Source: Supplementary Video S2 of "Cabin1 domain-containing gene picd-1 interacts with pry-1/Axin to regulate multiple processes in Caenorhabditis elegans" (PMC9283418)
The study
The authors examine picd-1, a nematode gene encoding a protein with a domain similar to mammalian CABIN1, and its relation to pry-1, the worm Axin gene. They compare wild-type, single-mutant and double-mutant animals in development, reproduction, stress resistance and ageing.

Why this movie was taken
It belongs to the examination of the egg-laying system in picd-1(bh40) mutants. In the bh40 allele, made by CRISPR, 84 bp of the first exon are replaced by a sequence with stop codons in different reading frames. The movie is a single greyscale transmitted-light view (it looks like DIC) of part of one animal; no fluorescent marker is visible. The age, temperature, mounting, frame interval and scale are not given for this movie, and no clock or scale bar is visible in the first and last frames.

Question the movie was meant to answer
What do the egg-laying system and the contents of the body around it look like in a living picd-1(bh40) animal?

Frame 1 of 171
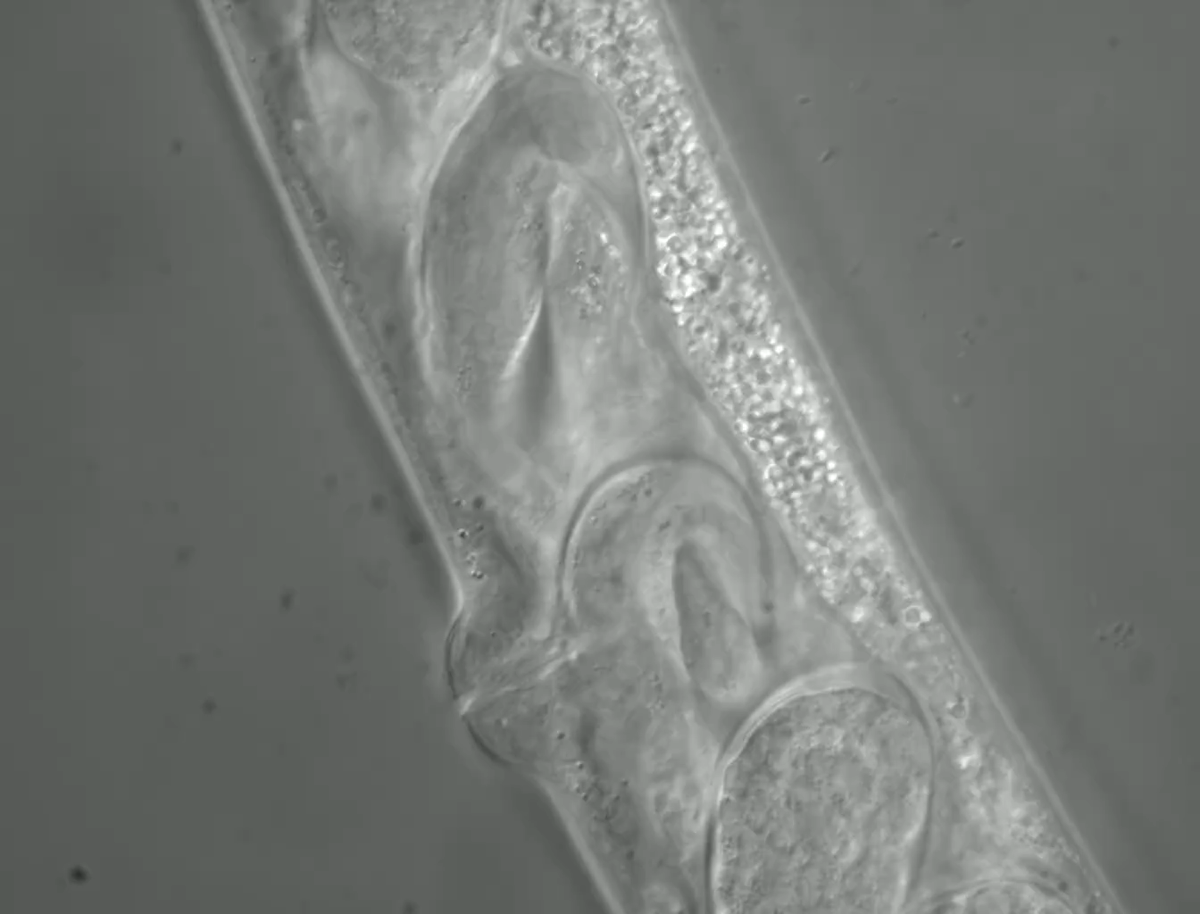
This is the mid-body of an adult hermaphrodite, where the uterus holds fertilized eggs and opens to the outside through the vulva on the ventral side. In wild-type worms, the HSN and VC motor neurons drive the vulval muscles, which open the vulva while uterine muscles help push eggs out. Embryos normally leave at about gastrulation, two to three hours after fertilization (PMC10987095), and finish developing outside. The experiment asks whether this outlet and its contents look normal when picd-1 is disrupted.

Here the uterus is retaining embryos well past the usual laying stage. Beside the vulva, one embryo has elongated and folded back on itself inside a curved eggshell. A larger folded animal lies next to it, yet it is no wider than the rounder egg on the other side; without a complete shell outline I can't tell whether it has hatched. That rounder, granular egg is at an earlier stage, and two more eggs are cut off at the ends of the view, so at least five young of mixed ages crowd the uterus. The vulval lips bulge beyond the body wall by about a tenth of the body's width around a visible cleft, suggesting a protruding vulva, though crowding might add to a bulge this modest. The granule-packed intestine is confined to the dorsal side by the crowded uterus.

Retention could reflect faulty vulval structure, weak muscles or poor neural drive, and one still frame can't separate these. Movement inside the eggs would show that the retained embryos are alive.

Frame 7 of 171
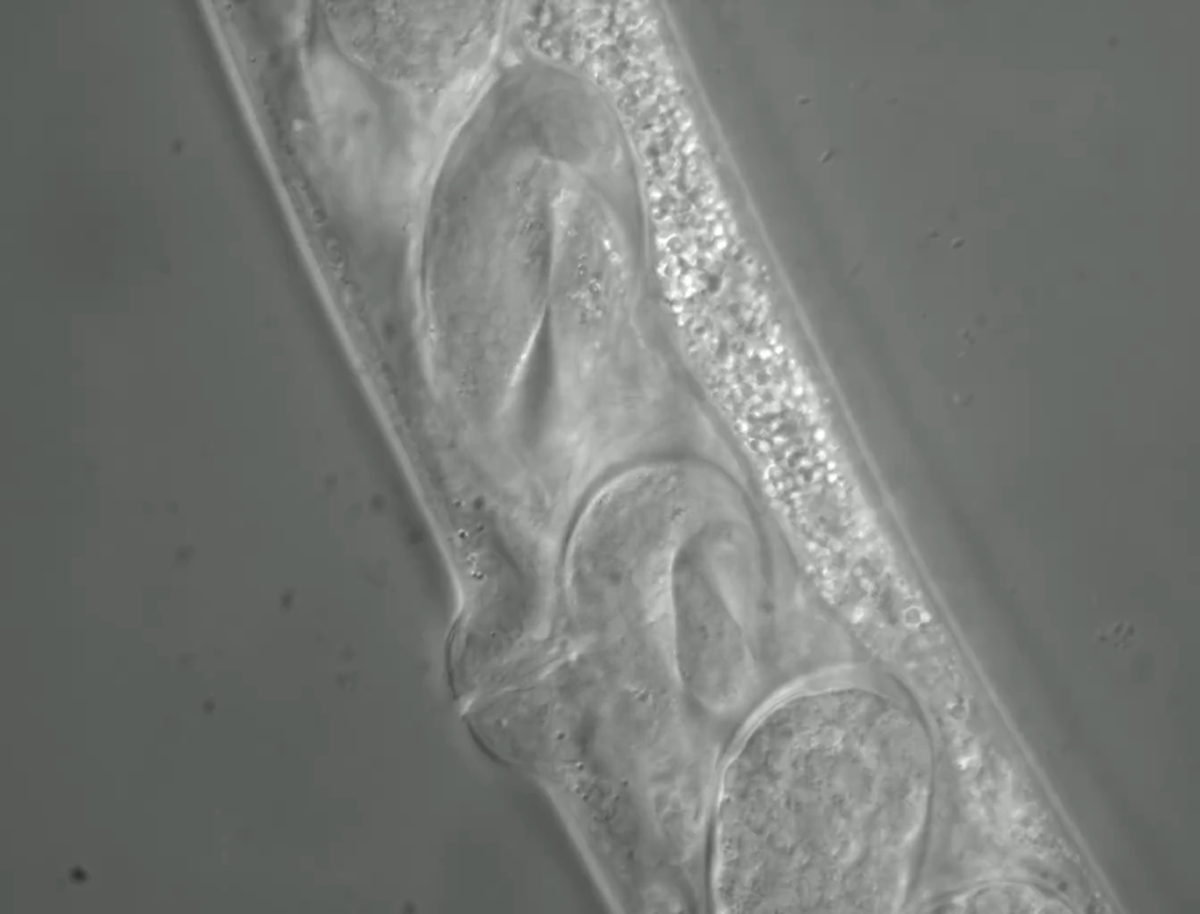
The embryo beside the vulva is alive and moving by its own muscles. Its body slides and bends inside an eggshell that stays put: the cleft between its folded limbs changes shape, and granules in the bend shift position from one frame to the next. The mother's vulva, the granules in her intestine and the neighbouring rounded egg hold still, so neither uterine squeezing nor a focus change explains this well. In wild-type embryos, body-wall muscles begin to twitch as the body elongates, hours after the usual laying stage, so the motion supports prolonged retention.

The larger folded animal also shifts, more subtly, along the cleft between its limbs and in the granules beside it, so it too is probably alive. This doesn't settle whether it has hatched. The rounded egg shows no such movement, as expected if it has not yet built working muscle.

The vulva does not open over this interval, but a pause this short cannot distinguish failed egg laying from the normal quiet between laying bouts.

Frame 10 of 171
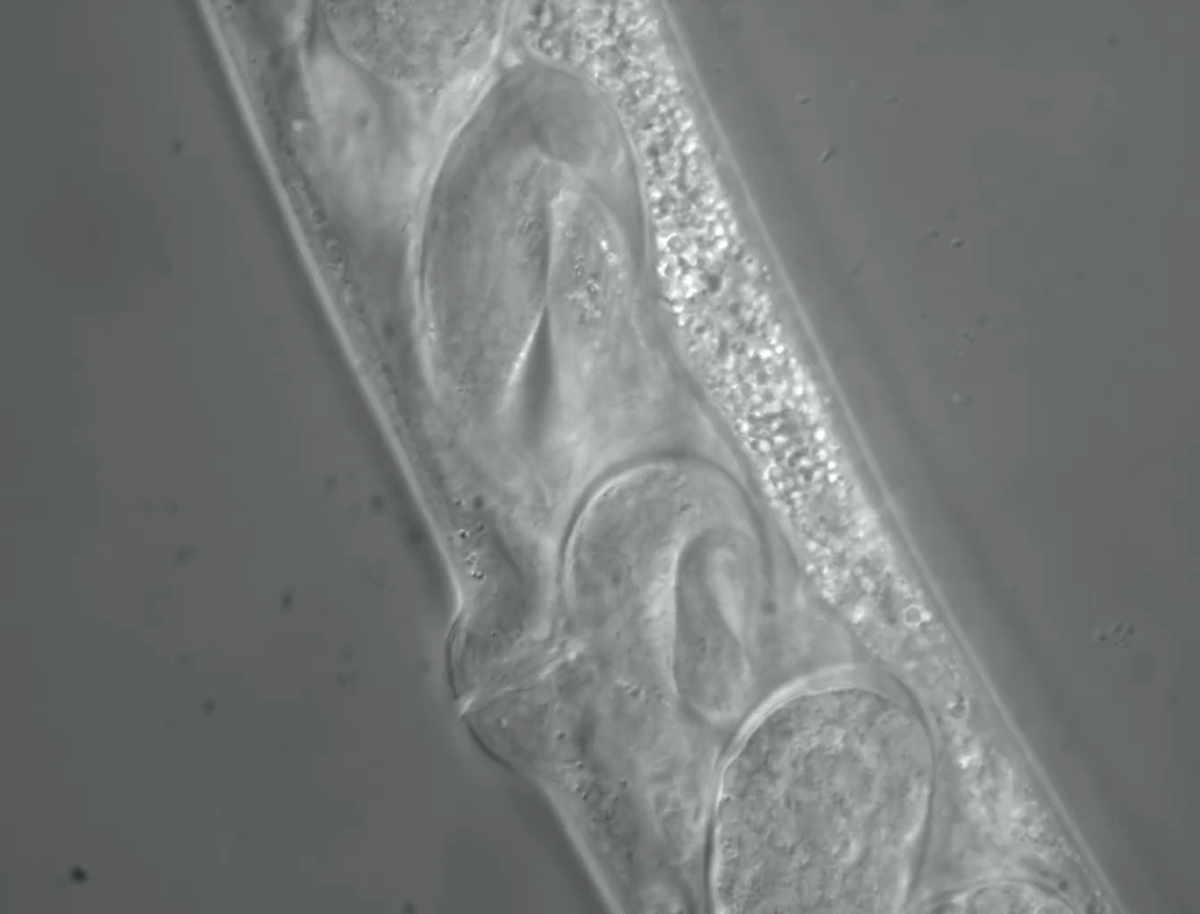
The embryo beside the vulva keeps moving under its own power, in small adjustments rather than one large turn. Over these frames the cleft between its limbs rounds out at the bend, and the edge of the inner limb changes contour and shading while the eggshell arc around it stays fixed. The inner limb is probably sliding or rolling slightly about its long axis, as alternating body-wall muscle contractions would cause; a single focal plane cannot separate the two. The continued motion supports the earlier reading that this embryo is alive and has working muscle.

The larger folded animal is nearly still here, with its cleft and granules almost unchanged. Such a short quiet spell says little about its health, and its earlier subtle shift remains weaker evidence of life than its neighbour's motion. The mother's vulval lips keep their shape, with no sign of muscles pulling them open, so the embryo's activity is not accompanied by any visible expulsion.

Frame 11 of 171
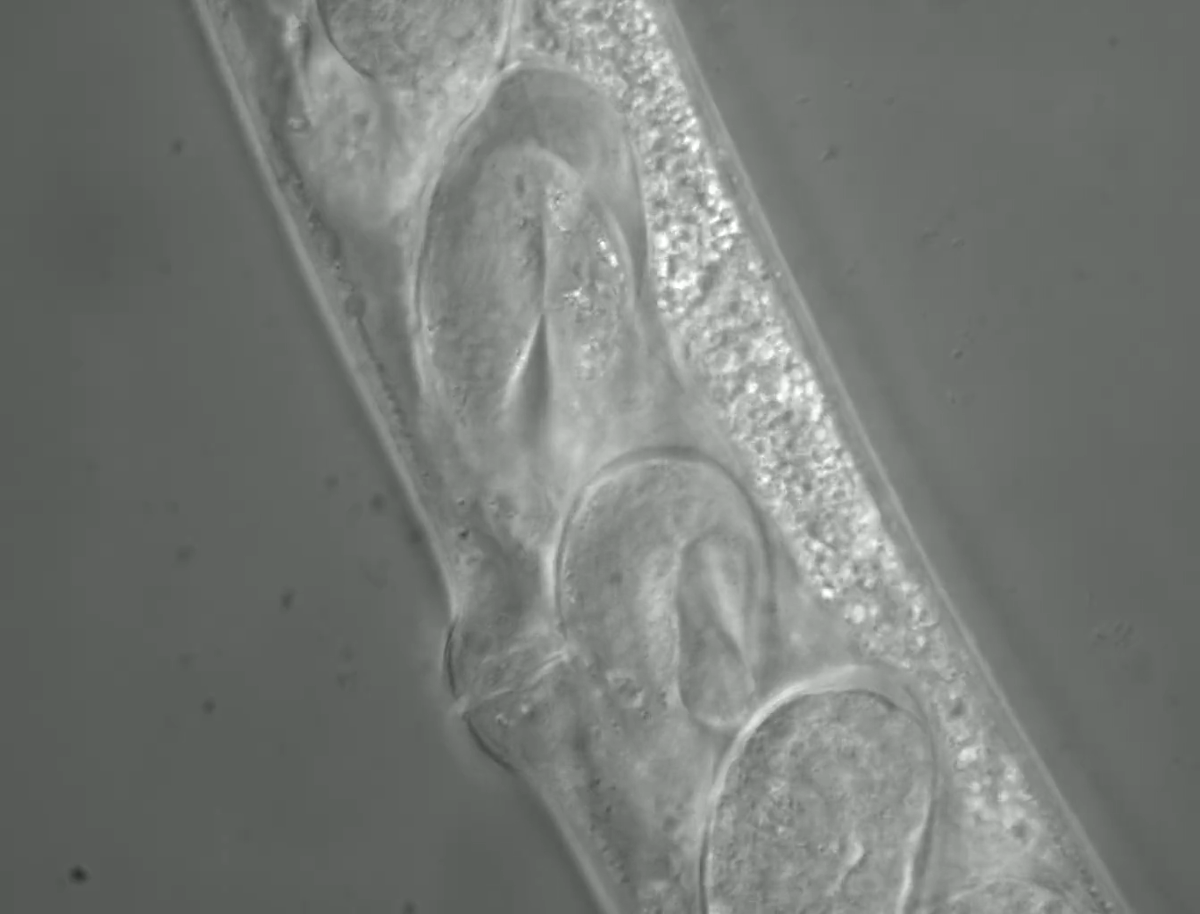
The mother's egg-laying system shows no sign of activity here; this interval mostly reveals a different depth of the same crowded uterus. Intestinal granules, vulval tissue, eggs and ventral body wall all change texture together, while the mother's outline barely moves. A focus shift or slight roll of the mother explains this better than uterine contraction, so I would not count the changed contours inside the embryos as muscle activity.

The new plane adds some anatomy. The larger folded animal shows a clearer inner edge to its bend, and the bright granules already visible in one limb are joined by a second group lower down. Both are probably in its gut, which fits advanced development. Its hatching status stays open. In the rounded egg, a small bright patch visible from the start lengthens into a short crease, perhaps a boundary between cell groups, though still no folded body.

The vulval lips still protrude, and their cleft holds no egg, so retention continues without a visible laying attempt.

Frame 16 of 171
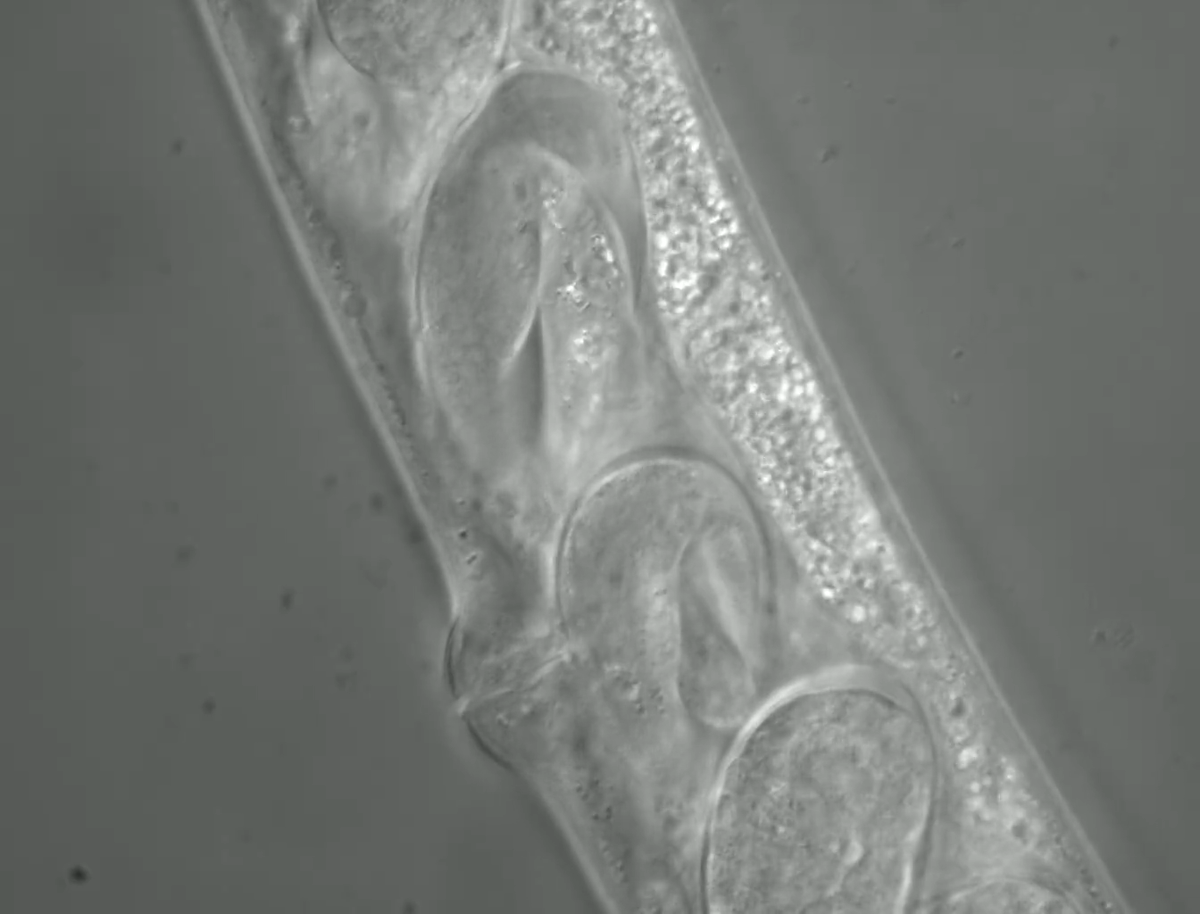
Both folded young are probably moving while the mother's egg-laying system stays quiet. Her intestinal granules, vulval tissue and the rounded egg change only a little as the view drifts slightly in depth, but the insides of both young change considerably more. Their own muscles therefore probably contribute, although at this unsettled depth I can't say how much.

The larger folded animal is the clearer case. The cleft between its limbs can now be followed farther toward the vulva, and its bright granules continue down one limb as a loose row, which strengthens the guess that they lie in its gut. A slight body roll or movement of the gut could bring that row into view. Its limbs still fade into the surrounding tissue without a traceable shell end, so hatching remains unresolved.

The vulval cleft is still the thin line seen from the start, crossing the protruding lips toward the uterus. The passage is therefore probably present but closed, though this doesn't show that it is properly connected or able to open.

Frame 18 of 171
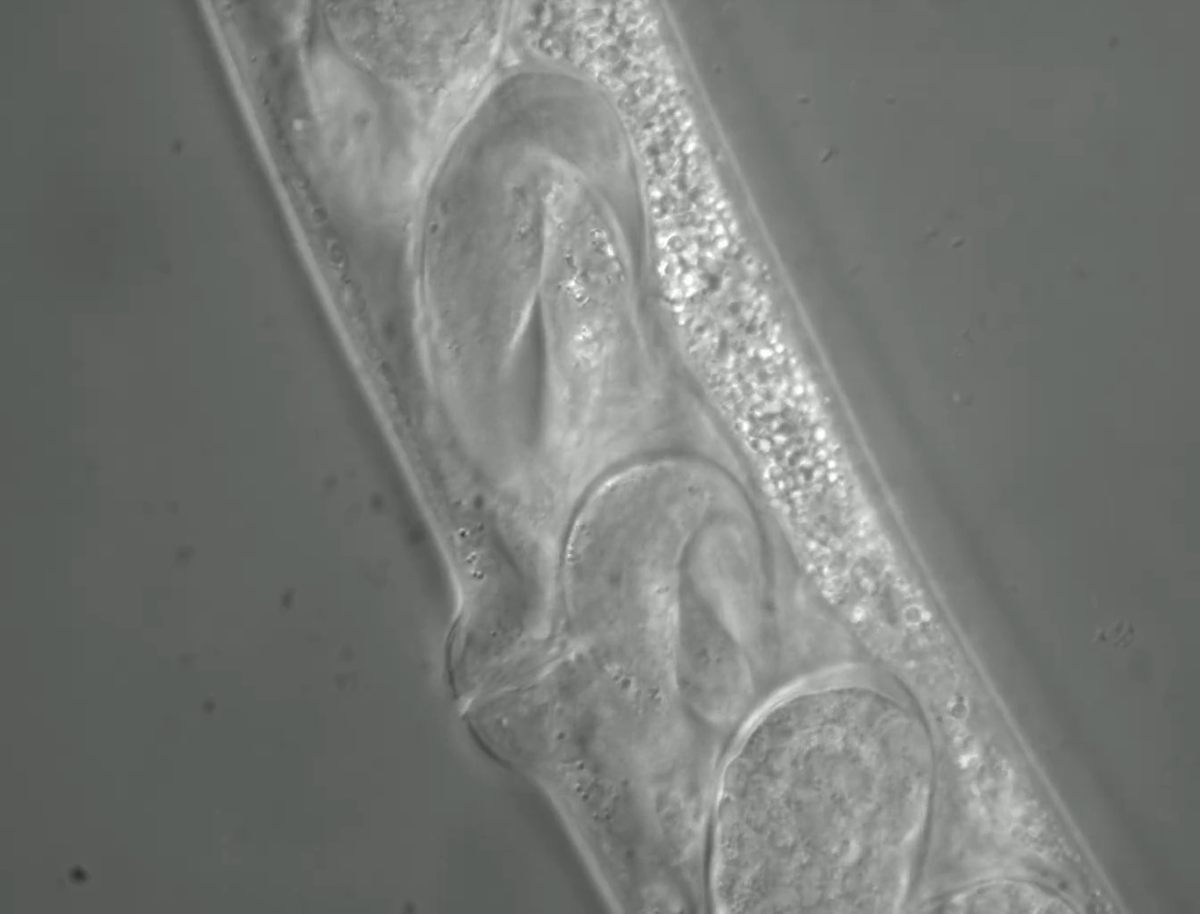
The view returns almost to the depth it had before the recent shift, and both folded young have moved in the meantime. The mother's intestinal granules, vulva and rounded egg now look nearly as they did then, so what still differs in the young is probably their own doing. In the embryo beside the vulva, the inner bend has become rounder and the dorsal limb broader, with granules newly visible beneath the eggshell, as a roll of the body would produce.

The larger folded animal has changed even more inside its fixed outline: its probable gut granules now run farther down one limb. A body roll or gut movement would fit, and this is good evidence that it is alive. A doubled contour along its ventral-facing flank, present since the start, shows a thin layer lying close against it. This could be an eggshell or the stretched uterine wall, leaving hatching open. The rounded egg's crease shortens again to a patch in the same place, so it is a fixed feature of that egg, whatever its nature.

The vulval lips keep their protruding shape, their thin cleft stays closed and no egg moves toward it.

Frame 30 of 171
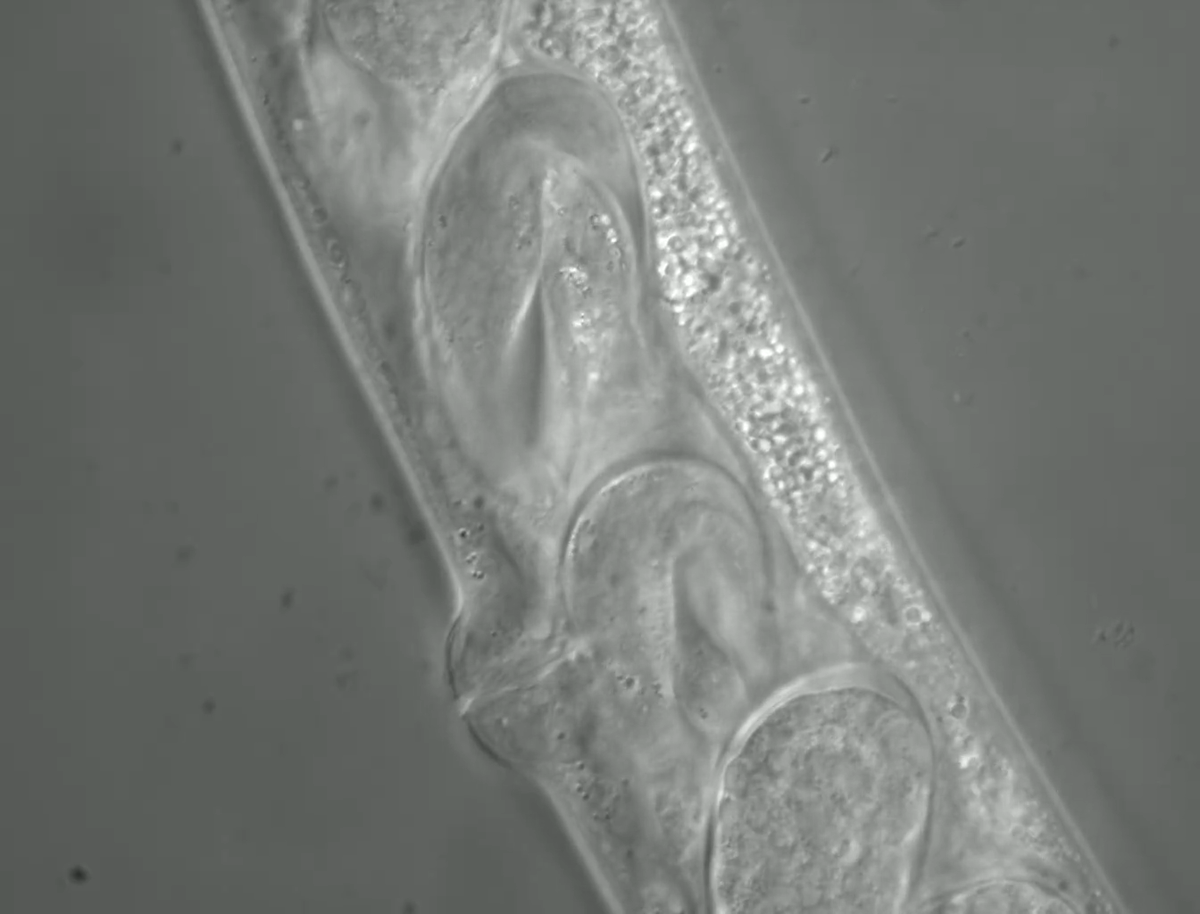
Both folded young are moving by themselves inside a quiet mother. Her intestinal granules, vulval lips and the rounded egg keep nearly the same texture throughout, so a depth change no longer explains much of the difference.

In the embryo beside the vulva, the smooth inner bend gradually sharpens into a notch, the inner limb's edge fades and granules near the vulva rearrange, all beneath an unmoving eggshell arc. The body is probably rolling or sliding as body-wall muscles contract unevenly around it, carrying its surface through the plane.

The larger folded animal changes at least as much inside its dorsal limb, mostly early in the interval: its probable gut granules regroup, and more appear farther down the limb toward the vulva while the cleft barely shifts. A roll of the body or movement of its gut would both fit, and this strengthens the evidence that it is alive. Its hatching status stays open.

The mother's vulval passage remains closed, so the young ones' activity is still not accompanied by laying.

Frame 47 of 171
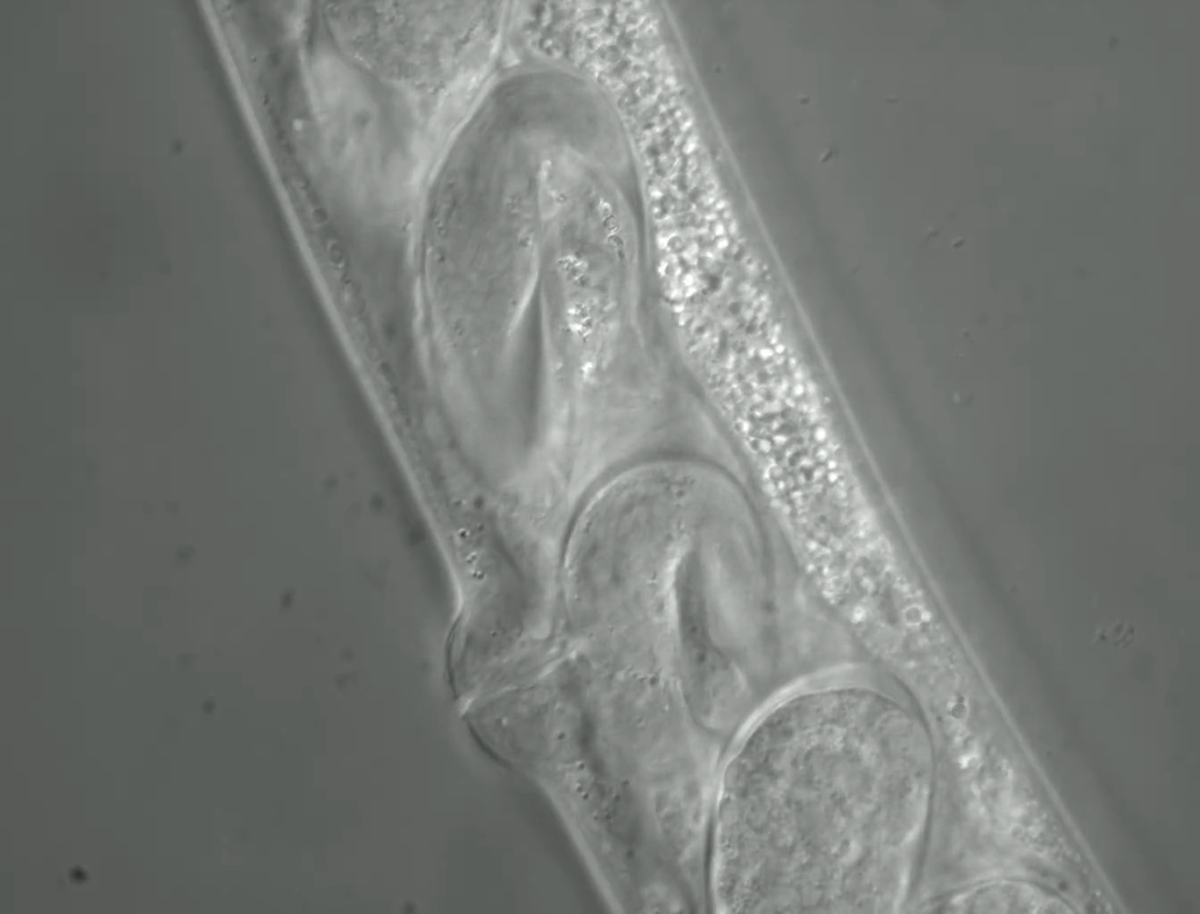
The embryo beside the vulva shifts again within its shell, first slowly and then in a quicker adjustment. Early on, the notch at its inner bend only creeps and sharpens; then the limb edge bows, the cleft becomes a deeper, better-defined groove, granules near the vulva line up in a short row and others appear beneath the shell at the bend. The mother's intestinal granules barely change, so a focus shift can explain only a small part of this. Uneven body-wall muscle contraction probably rolls or flexes the embryo in its tight space. The slow-then-quick pattern suggests intermittent muscle activity rather than passive drift.

The larger folded animal keeps its cleft and outline while its probable gut granules regroup and brighten along one limb. Slight rolling or gut movement could do this; hatching remains unresolved.

The vulval lips stay protruding and closed, and the rounded egg is essentially unchanged. The embryo's movement next to the outlet is therefore still not matched by any visible laying effort from the mother.

